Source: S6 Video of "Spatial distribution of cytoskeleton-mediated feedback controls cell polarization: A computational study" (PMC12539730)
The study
The authors use computational models of a signalling network coupled to the cytoskeleton to compare kinds of feedback in cell polarization. They compare simulated perturbations with films of living cells, Dictyostelium and human neutrophil-like HL-60 cells.

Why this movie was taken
It is one of the neutrophil perturbations. DMSO-differentiated HL-60 cells are filmed before and after CK666, an inhibitor of Arp2/3-mediated branched actin formation (50 µM). A "+CK666" label is printed in the later part; the exact time of addition is not stated in the text. Left panel, red: CRY2PHR-mCherry-KRas4B G12VΔCAAX, a light-recruitable Ras construct; the caption mentions no recruiting light for this movie. Right panel, cyan: LifeAct-miRFP703, which reports F-actin. Both panels show the same field. Confocal, middle plane of the cells. The printed clock runs from 00:00 to 13:18 (min:s) over 115 frames, about 7 s apart. Scale bar 5 µm.

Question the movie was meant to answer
What, if anything, changes in cell shape, movement and the distribution of F-actin when CK666 is added?

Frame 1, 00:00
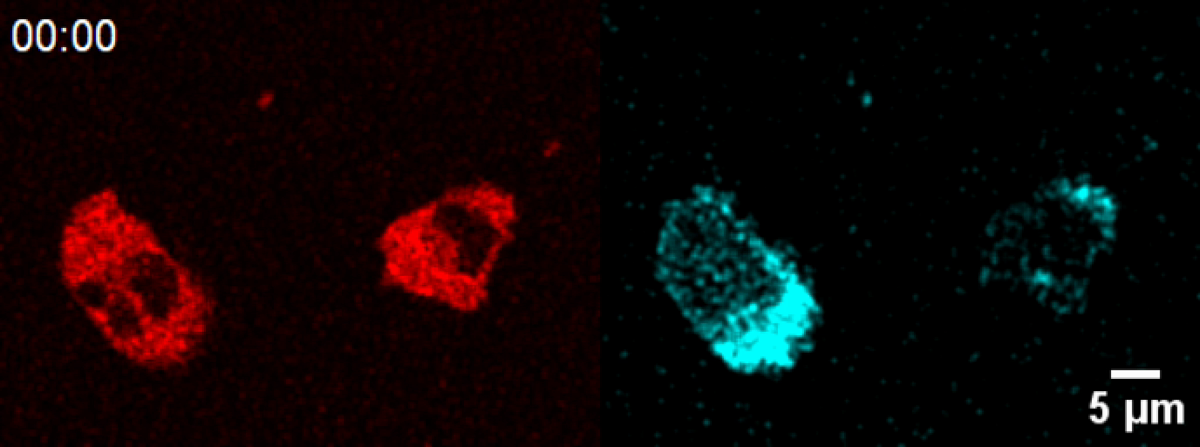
These are two neutrophil-like HL-60 cells, whose migration depends on keeping a front and a rear distinct. In such cells, Ras, PI3K and Rac signalling at the front activates the Arp2/3 complex through WAVE. Arp2/3 nucleates branches on existing filaments, and the growing network pushes the membrane outward, while RhoA and myosin II contract the rear. Actin also feeds back on the signalling. CK666 holds Arp2/3 inactive, so it tests how far polarity, shape and movement depend on branched actin; formin-built filaments should be spared directly.

No CK666 label is printed yet, so I take this as the untreated state. The larger cell is already strongly polarized: LifeAct reports dense F-actin filling a broad cap at one end, with only a thin, patchy cortex around the rest of the elongated body. That cap is probably a lamellipod-like front, though only movement can confirm it. The neighbour has a weaker F-actin patch on one edge; lower reporter expression could explain the dimness. The Ras construct, lacking its CAAX membrane anchor, lies throughout the cytoplasm without obvious enrichment at the actin-rich end, as expected if unrecruited. It outlines dark compartments, probably nuclear lobes, which are segmented in differentiated cells.

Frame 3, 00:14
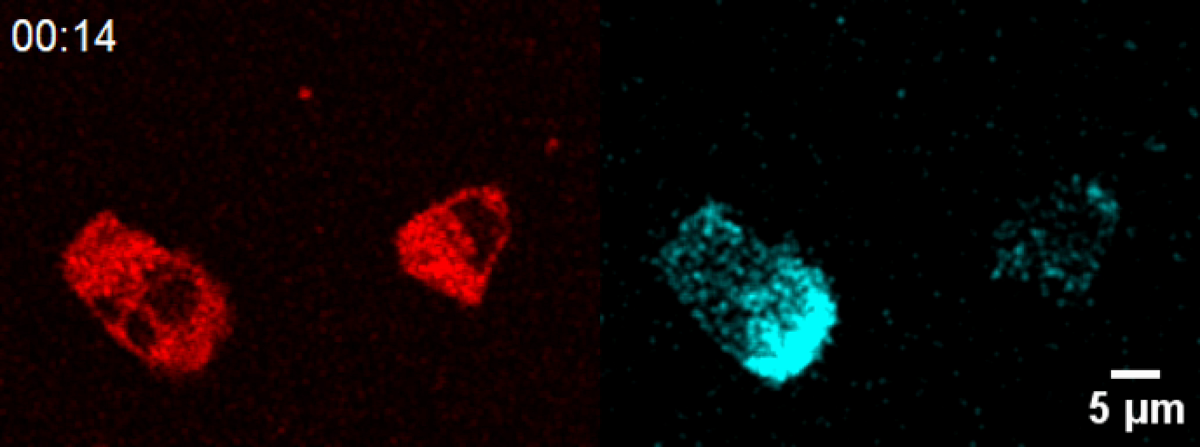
The larger cell is crawling, and its F-actin cap is confirmed as the front. In 14 s the capped edge advances roughly 2 µm, or about 8 µm/min, within the usual range for neutrophils. LifeAct stays dense at that edge as it moves, condensing toward a crescent along the membrane. The network therefore probably assembles at the edge and disassembles behind it, since a static gel would be left behind. The opposite end draws in by a similar amount and the nuclear lobes travel along, so protrusion and rear retraction are coupled, presumably through myosin II contraction at the back.

The neighbour behaves differently: the side away from its F-actin patch pulls in by nearly 2 µm, but the patch's edge does not advance and its LifeAct signal fades. Contraction may be outpacing protrusion there, though the cell may also have shifted relative to the focal plane. The Ras construct remains cytoplasmic in both cells, and no CK666 label has appeared, so this is baseline behaviour.

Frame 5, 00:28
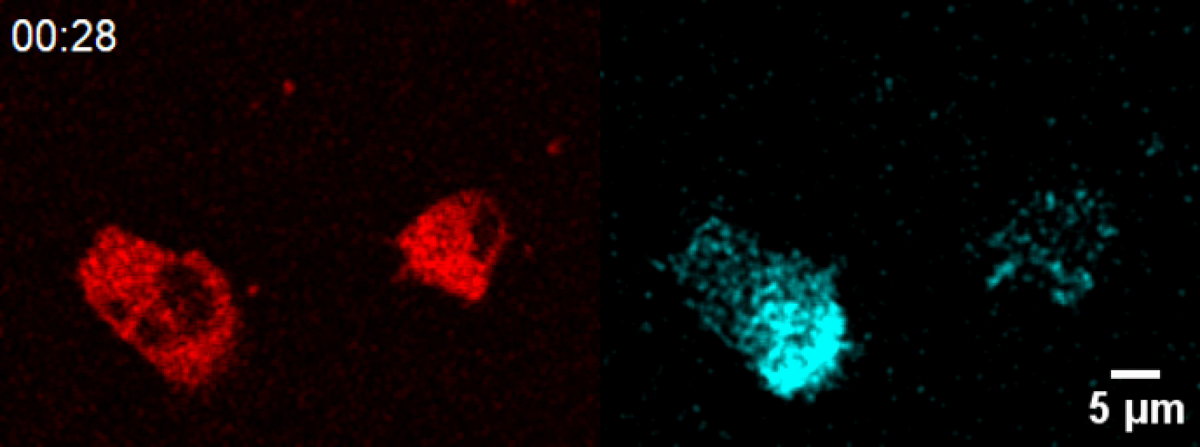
The larger cell keeps crawling, with its polarity intact, while the F-actin network behind its leading edge is remodelled. The front advances another 1 to 1.5 µm and the rear follows by a similar distance or slightly more, so the two ends remain coupled. LifeAct is still densest at the front, but the band loosens: gaps appear, one flank dims and the signal reaches farther back toward the nucleus. The condensation into a crescent I noted earlier was therefore probably a passing fluctuation. Local bursts of Arp2/3 branching, offset by cofilin-driven disassembly and rearward flow, could produce this unevenness. A wisp of F-actin just behind the withdrawn cell body may be a retraction fibre.

The neighbour stays in place and its F-actin patch is gone, leaving faint, scattered cortical signal, so it lacks a stable front for now. The Ras construct remains cytoplasmic in both cells. With no CK666 label yet, this variability is part of the baseline.

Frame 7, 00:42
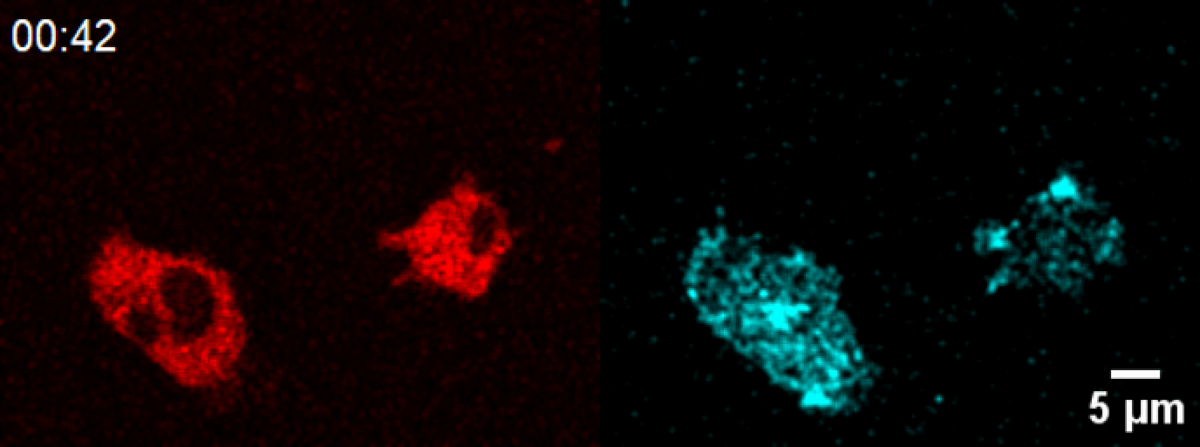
The larger cell abruptly loses its dense frontal F-actin cap. The cap still holds as a band after the first 7 s, with a fainter actin margin ahead of it, but in the next 7 s LifeAct spreads more evenly through the cell, leaving a small focus at the leading tip and another overlapping the nuclear region. That second focus probably lies above, below or between the nuclear lobes. Rapid network disassembly could do this, though a focal shift or display rescaling could exaggerate the evenness. The cell stays elongated, and a thin, actin-containing front edges forward 1 to 2 µm, so direction outlasts the cap for now.

The neighbour gains bright F-actin foci at two corners as short, pointed processes extend there, suggesting competing protrusion sites rather than one front.

The Ras construct remains cytoplasmic. Both cells change without a CK666 label, so this may be spontaneous; drug arriving before the label cannot be excluded.

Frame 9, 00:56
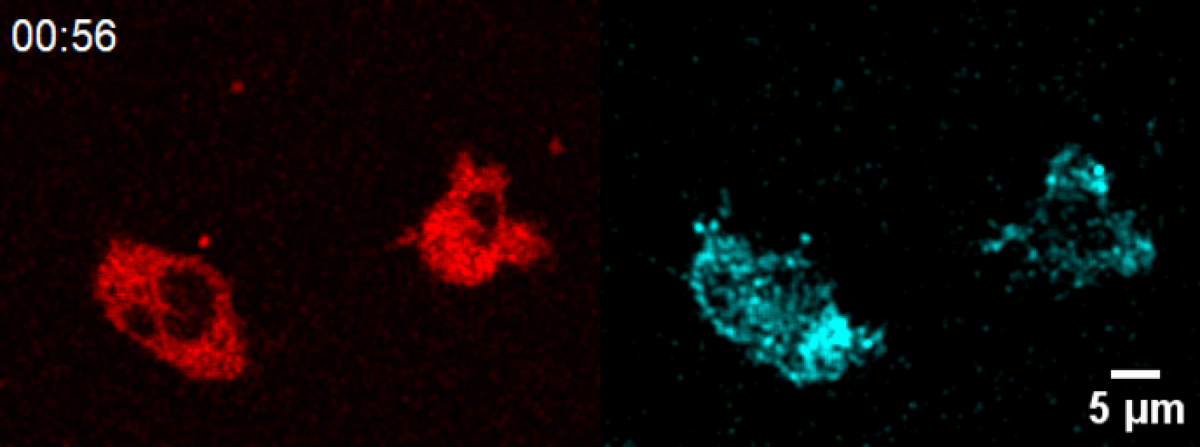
The larger cell rebuilds its frontal F-actin, so the cap loss I noted was temporary. LifeAct first gathers in a small lobe at one front corner, which pushes out about 2 µm, then condensed into a dense patch just behind a ragged margin, while the focus over the nucleus disperses. The former tip focus disappears and that side draws back, suggesting that branching restarted at a new site and reoriented the front. The lobe holds little cytoplasmic Ras construct, as expected for a thin, actin-packed lamellipod. The rear and nuclear lobes barely move, so protrusion briefly outruns retraction; bead-like actin spots at the tail are probably adhesive remnants.

The neighbour extends two lobes by about 3 to 4 µm, with F-actin at both ends and cytoplasm flowing in, while its third process thins and shortens, supporting competition between fronts.

With no CK666 label yet, this quick recovery makes early drug arrival less likely.

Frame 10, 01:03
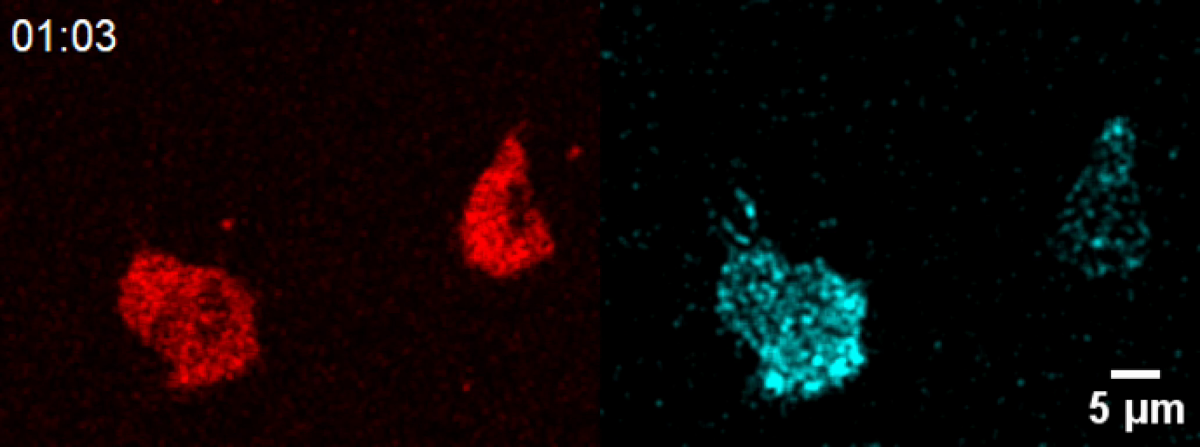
Both cells look rearranged in what the clock says is one 7 s step, and this is probably a break in the recording as much as a fast response. Each earlier step left the cells' outlines overlapping by about 80 to 88%; here the overlap is only 55%. A speck beside the neighbour that had stayed put also jumps about 2 µm, so the field itself shifted, as it might if filming was disturbed or paused to add liquid. The real elapsed time is uncertain, and drug could already be arriving although no CK666 label is shown.

The larger cell is shorter and broader. Its narrow, ragged lobe has gone and F-actin lies in dense clumps along a wider front, as if Arp2/3-driven assembly had spread along the edge, leaving an actin-rich front and an actin-poor back. Once the shift is subtracted, both ends have drawn in by less than 1 µm, so the cell shortens rather than advances. The nuclear lobes are hardly resolved, so a changed focal plane may add to this. Short actin strands now stand at the tail.

The neighbour has gone from three extensions to a teardrop with one pointed, actin-marked tip and faint F-actin elsewhere. One site may have won the competition, but the intermediate steps were not recorded.

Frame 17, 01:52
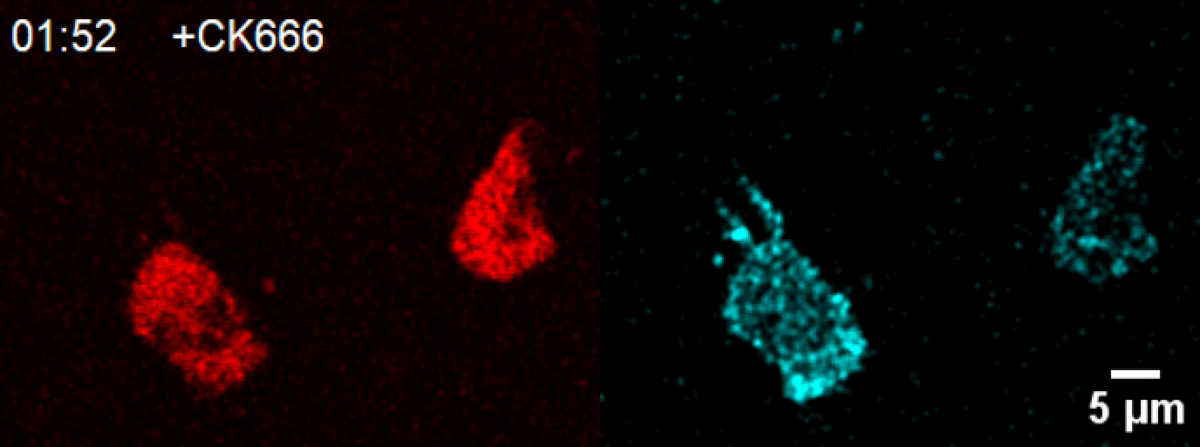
The CK666 label is on from 01:10, and over the next 42 s both cells become strikingly quiet. Their outlines now overlap by roughly 90 to 95% from one frame to the next, against about 84% on average at the start. The larger cell keeps its polarity but its front gains only about 0.6 µm, against roughly 2 µm in 14 s while it was crawling; one shoulder withdraws and the body narrows. Losing new Arp2/3 branches would weaken protrusion in this way. However, the cell had already slowed by 00:42 to 00:56, and the abrupt break and field shift just before the label suggest that liquid went in at that point, so the drug's first seconds are probably not resolved.

The frontal F-actin is running down. LifeAct forms a sharp crescent at 01:10, loosens by 01:38 and brightens only briefly at the front corners, and the area of dense frontal F-actin falls by about 40% since 01:03. Actin still turns over there, because drug entry is incomplete or because formins contribute.

The strands at the tail do the opposite: they persist, thicken and join the rear, so they are probably retraction fibres or tail processes. The neighbour keeps its teardrop shape but loses its actin-rich tip, and the Ras construct remains cytoplasmic.

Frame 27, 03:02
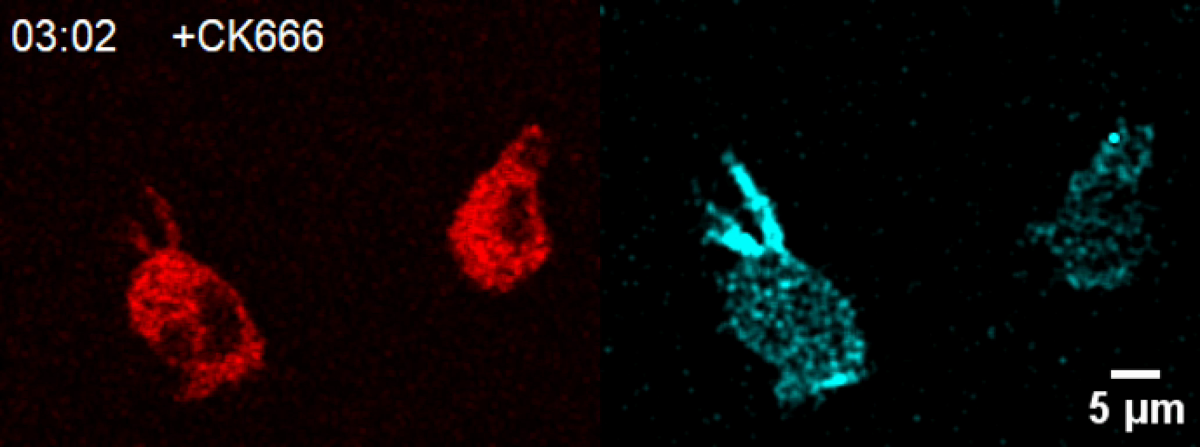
With CK666 present, the larger cell has stopped crawling, and its F-actin balance shifts from front to rear. Over 70 s its front and body advance by less than about 1 µm. The broad frontal LifeAct network thins into patches and its dense area falls to about a third, while the dense F-actin in the rear strands more than doubles.

The front still makes slender actin, but no sheet. A thin spike projects there at 02:27, another at a different angle at 02:48, and a short bright streak lies along the same edge at 02:55 and 03:02. The streak is probably such a spike folded against the margin rather than surviving lamellipodial network.

The rear strands become the cell's densest F-actin, brightening most after 02:41. The longest reaches about 3 µm farther out while the body stays put, and the Ras construct becomes visible inside the strands, so they are actin-filled and probably growing processes. Untreated HL-60 cells in the study's other films also carry forked, F-actin-rich processes at the rear, so the processes alone are not a drug effect; what stands out here is that they brighten as the front fades. Actin freed from the front may feed formin- or Ena/VASP-built bundles; bundling by contraction is an alternative.

The neighbour keeps its teardrop shape, with faint, scattered F-actin and a few fine side projections, and forms no broad front.

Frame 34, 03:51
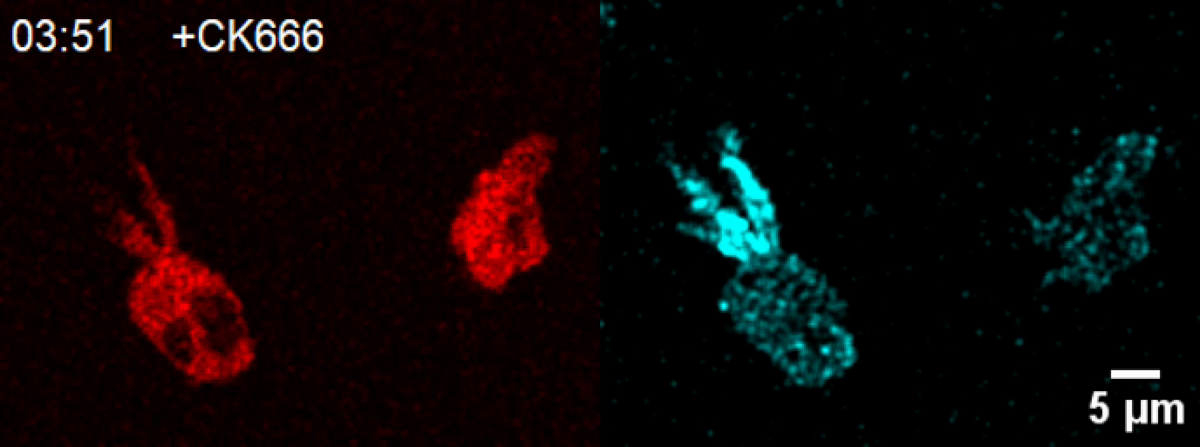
With CK666 present, the larger cell loses the last of its broad front while its F-actin-rich rear processes keep lengthening. By 03:51 the small front lobe has drawn in about 1 µm, leaving a smooth, rounded end with only small F-actin spots. Without new Arp2/3 branches, disassembly and cortical tension probably exceed what residual assembly can support.

The bright streak at the front margin stands out as a free spike at 03:09, which supports reading it as a bundle rather than a sheet. Another spike points from the opposite front corner at 03:16, lies sideways at 03:23 and is gone by 03:30, and one appears briefly on the flank. These look like filopodia, which formins or Ena/VASP can build from unbranched filaments, and HL-60 cells given CK-666 form long, filopodia-like protrusions in other work (PMC9033267). Spikes may also sweep through the confocal plane.

At the rear, the processes extend roughly 2 to 4 µm and their bases widen into a dense F-actin cluster. Their tips move outward while the body stays put, and the Ras construct extends with them, supporting growth over passive stretching behind a crawling cell. The neighbour remains a stalled teardrop with faint F-actin.

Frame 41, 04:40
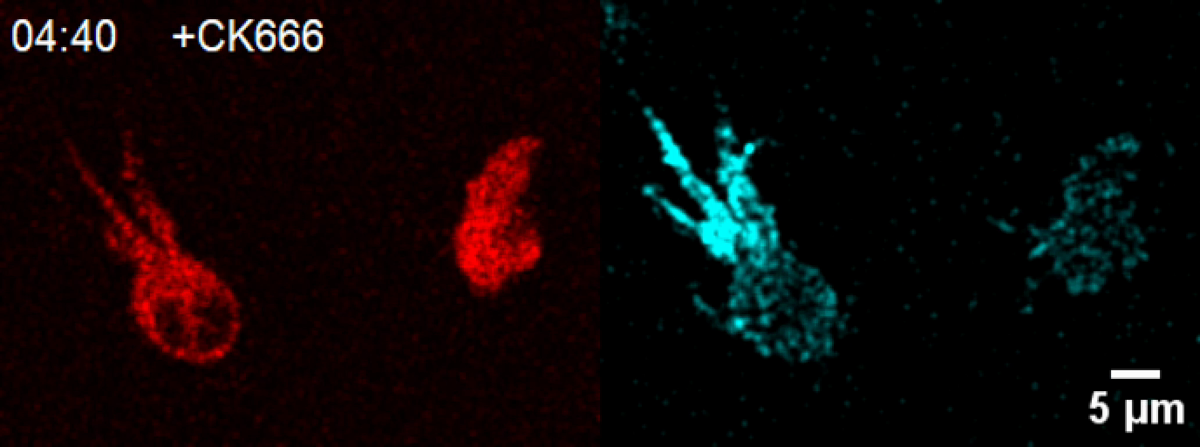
With CK666 present, the larger cell's former front is now passive: that end draws in by about 2 µm and the body rounds around its nuclear lobes, leaving sparse, even LifeAct there. F-actin stays concentrated at the former rear, where the Ras construct shows cytoplasm in a broadened neck feeding the processes. The actin axis has therefore effectively reversed, although the body has shifted only about 1 µm that way, so this isn't yet reversed crawling.

The processes are dynamic. One brightens and reaches roughly 3 to 4 µm farther out, mostly after 04:26, while its companion dims and develops a short side spike. A third lengthens sideways, then swings rearward within about 7 s. Such pivoting suggests slender, weakly attached bundles, probably formin- or Ena/VASP-built, and means some apparent growth could be movement into the focal plane. A small spike also appears on the flank.

The neighbour narrows and bends without any broad front, its F-actin still faint.

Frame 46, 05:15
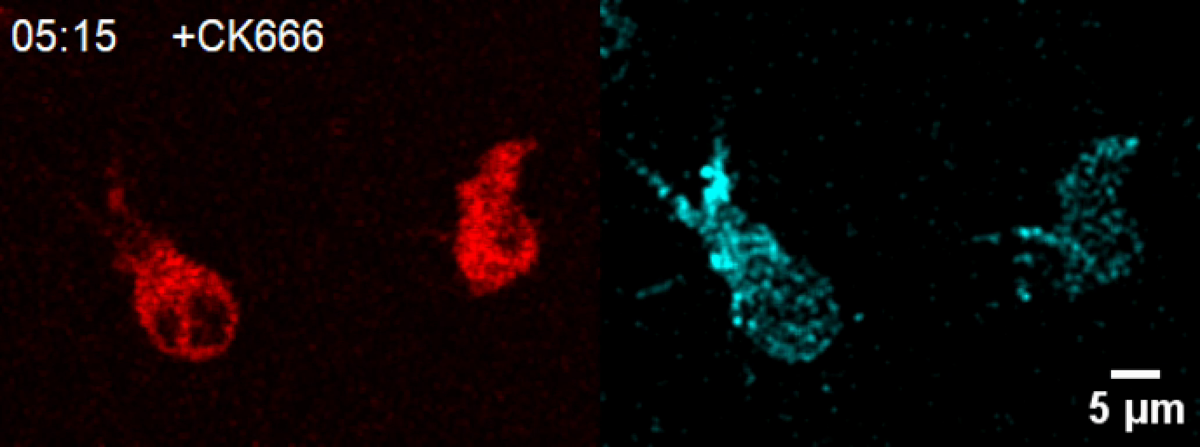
With CK666 still present, the larger cell's rear processes stop growing as a group and lose much of their F-actin, so the reversed actin axis persists but weakens. The longest process fades from a dense rod into a thin, beaded strand, mostly by 04:54, and the Ras construct nearly disappears from it. Its companion shortens into a compact, bright clump by 05:15. Bundle disassembly or retraction toward the cell could explain this, although movement out of the confocal plane probably contributes.

The neck merges more smoothly with the rounded body and its LifeAct becomes more diffuse, perhaps as the process bases are drawn in. The body stays in place, so the cell still has no working front. A slender side strand, its base out of view, swings toward the former front from 05:01 to 05:15, supporting weak attachment.

The neighbour sends out finer, longer side spikes, clearest at 05:15, probably from unbranched actin, yet it too forms no broad front.

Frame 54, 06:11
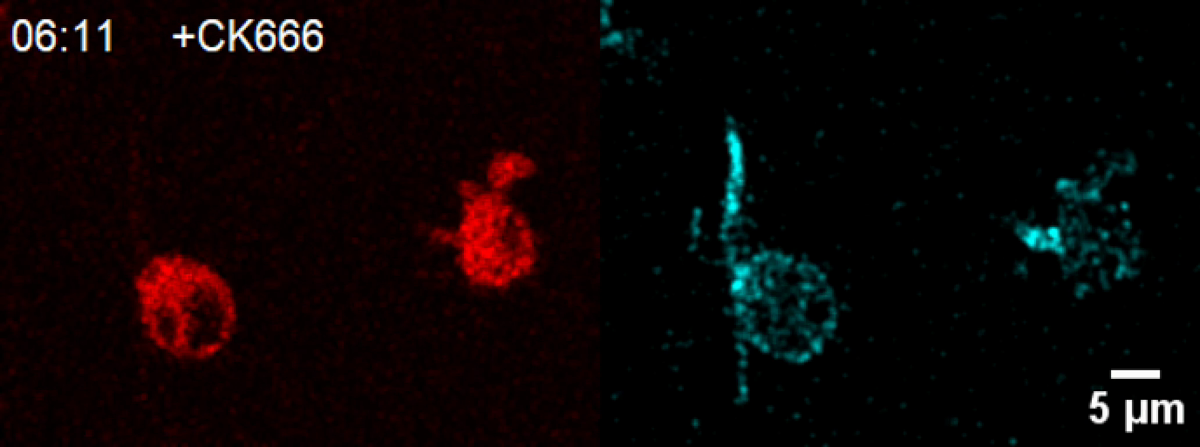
With CK666 present, the larger cell completes its rounding: most of the neck has drawn into the body by 05:36, and by 06:04 the Ras construct outlines a nearly circular body. Cortical tension, with no branched network to oppose it, could do this. The slender processes outlast the neck. The compact clump draws out into a thin rod whose dense F-actin reaches about 2 to 3 µm farther out by 06:11, so the shortening I noted earlier was temporary.

As the rod thins it loses its cytoplasm. The Ras construct in the processes falls from about a third of its level in the body at 05:36 to about a tenth at 06:11, while LifeAct there stays bright. Cytoplasm has probably been drawn back toward the body, leaving a narrow, actin-rich core, likely unbranched; at this width the dim signal alone cannot show how tightly it is packed. The other rear process breaks into beads by 05:50, then only a short piece is visible, through disassembly or tilting out of focus. Strands beside the body pivot again, so they look weakly anchored.

The neighbour gathers F-actin from its side spikes into a bright cluster on a short stub, its first strong accumulation since the drug. Meanwhile its teardrop tip is pinched into an actin-poor knob, probably by contraction. Neither cell forms a broad front.

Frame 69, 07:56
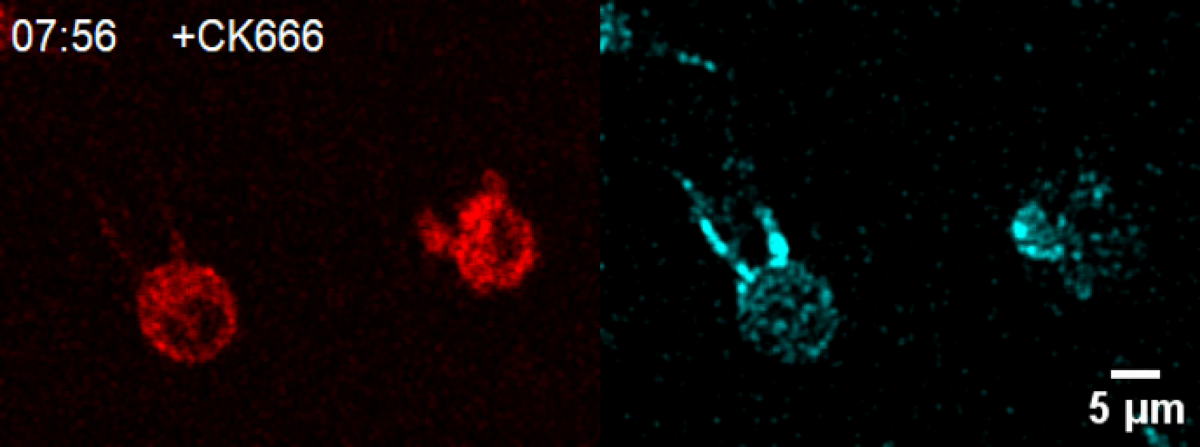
With CK666 present, the larger cell stays round and in place, but its former rear keeps remaking F-actin processes. The long rod shortens to a clump at its base by 06:25, as a side spike about 5 µm or longer fans out beside it. By 06:39 a straight process stands there again beside the spike, so these bundles retract, pivot or tilt within seconds rather than disappear for good. A thin strand beyond the former front is last seen at 07:00. From then two straight, actin-dense processes stand out: one reaches about 4 µm farther by 07:56, while the other shortens by about 2 µm and thickens at its base. Unbranched actin assembly, probably by formins or Ena/VASP, could be building them from a persistent cortical site, with bundle contraction or tilting also affecting their length.

The neighbour's pinched knob shrinks while its side stub fills with Ras construct and broadens into a blunt lobe, whose outer rim gains a curved F-actin band by about 07:28 to 07:42. Cytoplasm may be squeezed into the lobe as a bleb that then rebuilds its cortex, although residual Arp2/3 activity is possible. The lobe advances only 1 to 2 µm and the cell doesn't crawl.

